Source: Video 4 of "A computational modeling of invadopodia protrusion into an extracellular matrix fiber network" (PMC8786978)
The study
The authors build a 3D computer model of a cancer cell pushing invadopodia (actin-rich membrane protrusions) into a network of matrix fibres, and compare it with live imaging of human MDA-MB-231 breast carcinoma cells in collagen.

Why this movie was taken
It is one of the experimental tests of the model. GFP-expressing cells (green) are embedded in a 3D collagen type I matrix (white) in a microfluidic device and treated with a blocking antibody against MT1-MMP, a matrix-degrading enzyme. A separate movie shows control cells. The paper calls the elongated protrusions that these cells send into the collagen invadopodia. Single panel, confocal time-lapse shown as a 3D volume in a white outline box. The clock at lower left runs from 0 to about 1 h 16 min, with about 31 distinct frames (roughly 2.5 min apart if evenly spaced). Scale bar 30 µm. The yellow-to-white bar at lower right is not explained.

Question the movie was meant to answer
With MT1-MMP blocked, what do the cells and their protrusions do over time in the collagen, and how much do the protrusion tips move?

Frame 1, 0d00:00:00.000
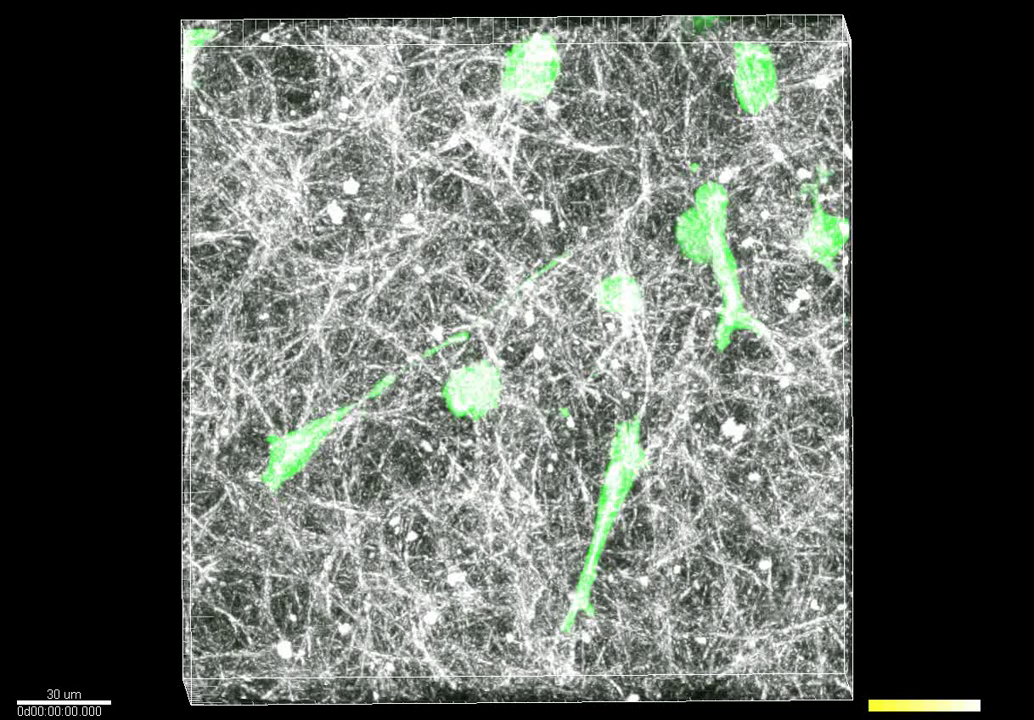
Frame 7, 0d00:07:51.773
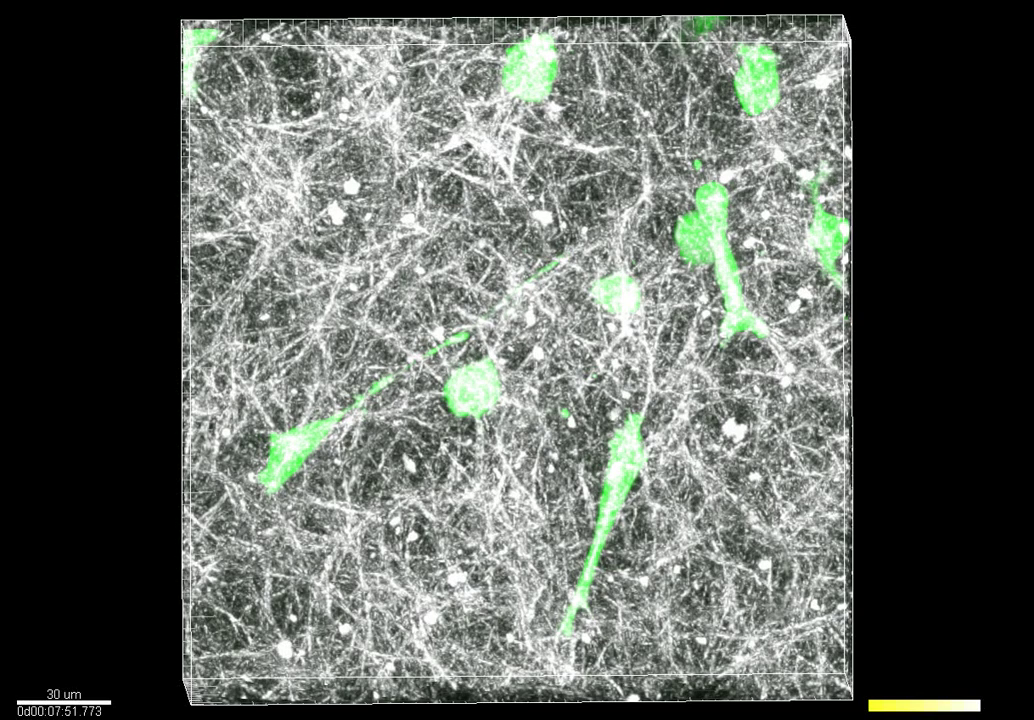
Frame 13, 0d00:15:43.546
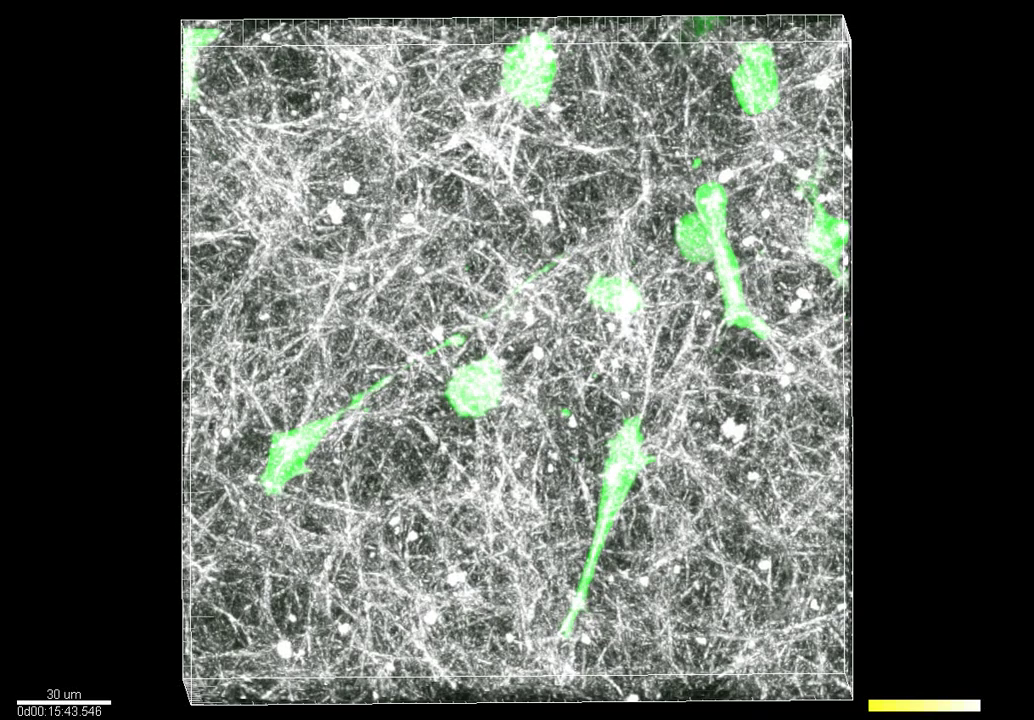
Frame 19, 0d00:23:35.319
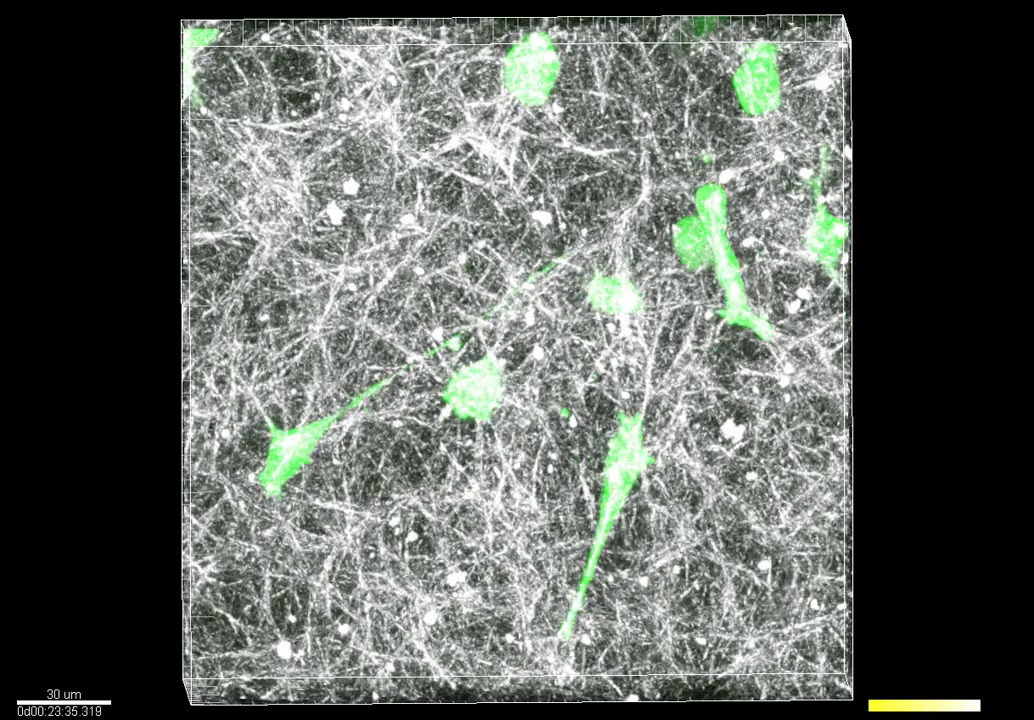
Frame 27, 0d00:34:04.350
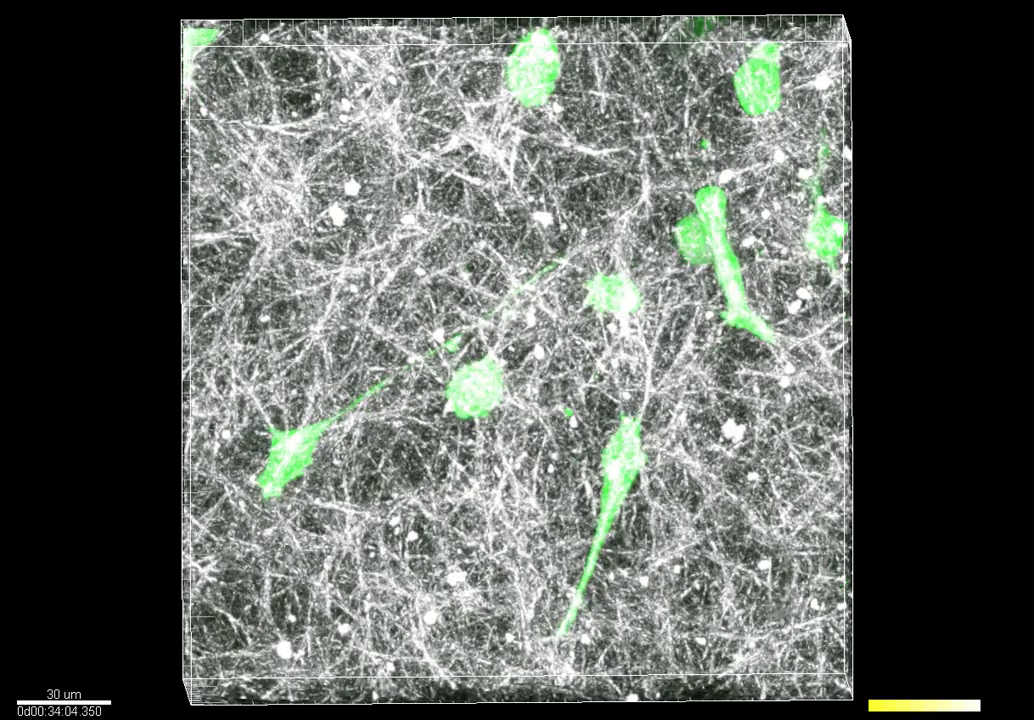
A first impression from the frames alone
The spindle front spreads into a wide crown while net growth occurs at its thin opposite end. Seen: the front changes from a narrow point into a broad, angular wedge with several competing spikes that make little ground, while the thin end lengthens in two late steps (about 47–55 and 66–76 min), about 7 µm by the notes' measure. Inference: apparent polarity and actual advance are decoupled. A front that cannot pass the mesh may spread sideways, while a process thin enough for existing pores can still grow. The thin end could also be a tail being stretched, but the front gains only about 2 µm, so front advance alone would not explain an outward-moving tip.

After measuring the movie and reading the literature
Cell's broad end stalls while thin tip grows
In one cancer cell whose collagen-cutting enzyme was blocked, the broad end widened with little advance while the thin opposite end grew about 6-7 micrometres and its shaft thinned, but untreated cells also extend tips and thin their shafts, so the block is not shown to be the cause.

What could not be tested comes first. Nothing here tests cause: there is no z-stack, nucleus, cytoskeleton or pore measurement, and only one field per condition. The one available test, the control movie, came out against a split specific to the MT1-MMP block.

The observation itself is real in one cell. The spindle's thin tip moves outward by about 6-7 µm in 76 min, in steps, while the broad end gains about 2-3 µm and slips back. The broad end widens from about 9 to 13 µm at a low threshold, but hardly at a high one, and ends with three spikes. Collagen near the tip moves less than about 0.6 µm. One strict detection setting loses the dim tip, and tilt in depth cannot be excluded.

The first reader missed that the shaft between the ends thins to about 0.6 of its starting width, while area falls in the shaft and rises in the front. The simplest inference is that cytoplasm leaves the shaft for the body. A second blocked cell also thins its long process as its body becomes an angular wedge, but without measurable tip gain. So shaft thinning is 2 of 2 in the blocked field; the full pattern is 1 of 3 elongated cells.

The proposed sieve, wide ends blocked and thin ends free, fits the spindle but not its neighbours. Two wide blocked ends gain about 3-4 µm, as much as or more than the spindle's front. A 5 µm branch gains about 4.5 µm, a 6 µm branch retracts 7 µm, and the thinnest process does not measurably advance.

The control has the components without the block. Three clean narrow tips gain about 8-19 µm; other control tips retract. Three of four shafts thin, and one cell, C3, extends its tip while its shaft thins by about a third. Another extends its upper process by at least 18 µm while its opposite end goes out and returns slightly behind its start. That cell's shaft thickens, so thinning and tip growth are not tied together.

The source paper reports slower tips after the block (22.5 to 10.5 nm/s; Figure 5). I found no end-to-end comparison in the text passages, Figure 5 or the supplement read. The nearest paper opened, PMC6015082, already shows that MMP inhibition slows MDA-MB-231 and deforms nuclei, with degradation ahead of the nucleus and little at the front. What remains new is a description of one cell's two ends. I judge it ordinary two-ended remodelling, of low interest.

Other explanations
1. Mesh sieve, the first reader's idea: wide end blocked, thin end fits the pores (about 15% as main cause). SEEN FOR: spindle tip about 3.5 µm wide gains 6-7, front about 9 µm wide gains 2-3. SEEN AGAINST, other blocked ends: left wide end (8.5 µm) +2.9 to +4.1; right-cell top (11.8 µm) +3.8 to +4.1; right-cell right branch (5.1 µm) +4.5 to +4.8; right-cell left branch (6.4 µm) -7.3; left thin process (1.8 µm) no measurable gain (widths a check, gains a check, images). Two of three wide ends gain as much as or more than the spindle front; one of two narrow branches and the thinnest process do not advance. Pore size UNTESTED.
2. Passive stretching (about 5%). For: shaft thins. Against: tip moves outward further than the front against nearly still collagen.
3. Tilt in depth, dim signal or display threshold for most of the gain (about 10%). For: tip is dim; one strict setting fails; step-one timing depends on threshold. Against: four thresholds give 6.7-7.7 µm, end of tip brightens late. Tilt UNTESTED, no z.
4. Polarity reversal. Against as completed: area moves towards the broad end. Otherwise untested.

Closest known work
NEAREST, PMC6015082 (opened): MDA-MB-231 in 3D collagen; GM6001 slows invasion about 2-fold and deforms nuclei more; degradation is ahead of the nucleus and minimal at the cell front. Same: bulky part needs MMPs more than the leading tip. Differs: no opposite-end comparison. Left as new: only the paired description of one cell's two ends under MT1-MMP block.
PMC6175826 (opened): protease-independent invadopodial protrusions form channels before the body moves; channel formation and migration may be decoupled. Differs: mostly alginate-based gels, no crown.
PMC4589685 (opened): HT-1080 under marimastat keep about 50% invasion in aligned 1 mg/ml collagen, confined at 2.5 mg/ml. Population measures.
PMC5893312 (opened): branched microtubule-cored pseudopods in 3D collagen; no MT1-MMP block.
PMC10605924 (opened): MDA-MB-231BO protrusions 2-4 µm thick, about 25 µm/h, extend and retract; spheroids with basement membrane.
PMC6160491 seen in search only. PMC4046187 could not be opened.

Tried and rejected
Drift or matrix dragging (<=2 px). Bleaching or rescaling as the cause of shaft thinning: collagen and other cells are steady and three thresholds agree for the spindle; for the left shaft and control C4 the ratio depends strongly on threshold (0.64/0.45/0.15 and 0.55/0.19/0), so part of those is dimming. A check segmentation clipped the front; replaced by kymographs. Misplaced blocked-cell lines in a check redone in checks. WITHDRAWN from my first report: the left long process "losing about 8 µm"; frames show it thinning to a thread with its far fragment still in place, so that was signal dropout. Corrected: right-cell right branch +4.5 to +4.8 smoothed, not +6.4. Control C2 goes out >=12 µm (line end, beside a neighbour) and ends -2.4 to -2.7. C4, C6, C7, C8 tips not used: dim, merging or non-monotonic; note that C6 and C4 retract. No width-speed correlation computed: too few clean ends.

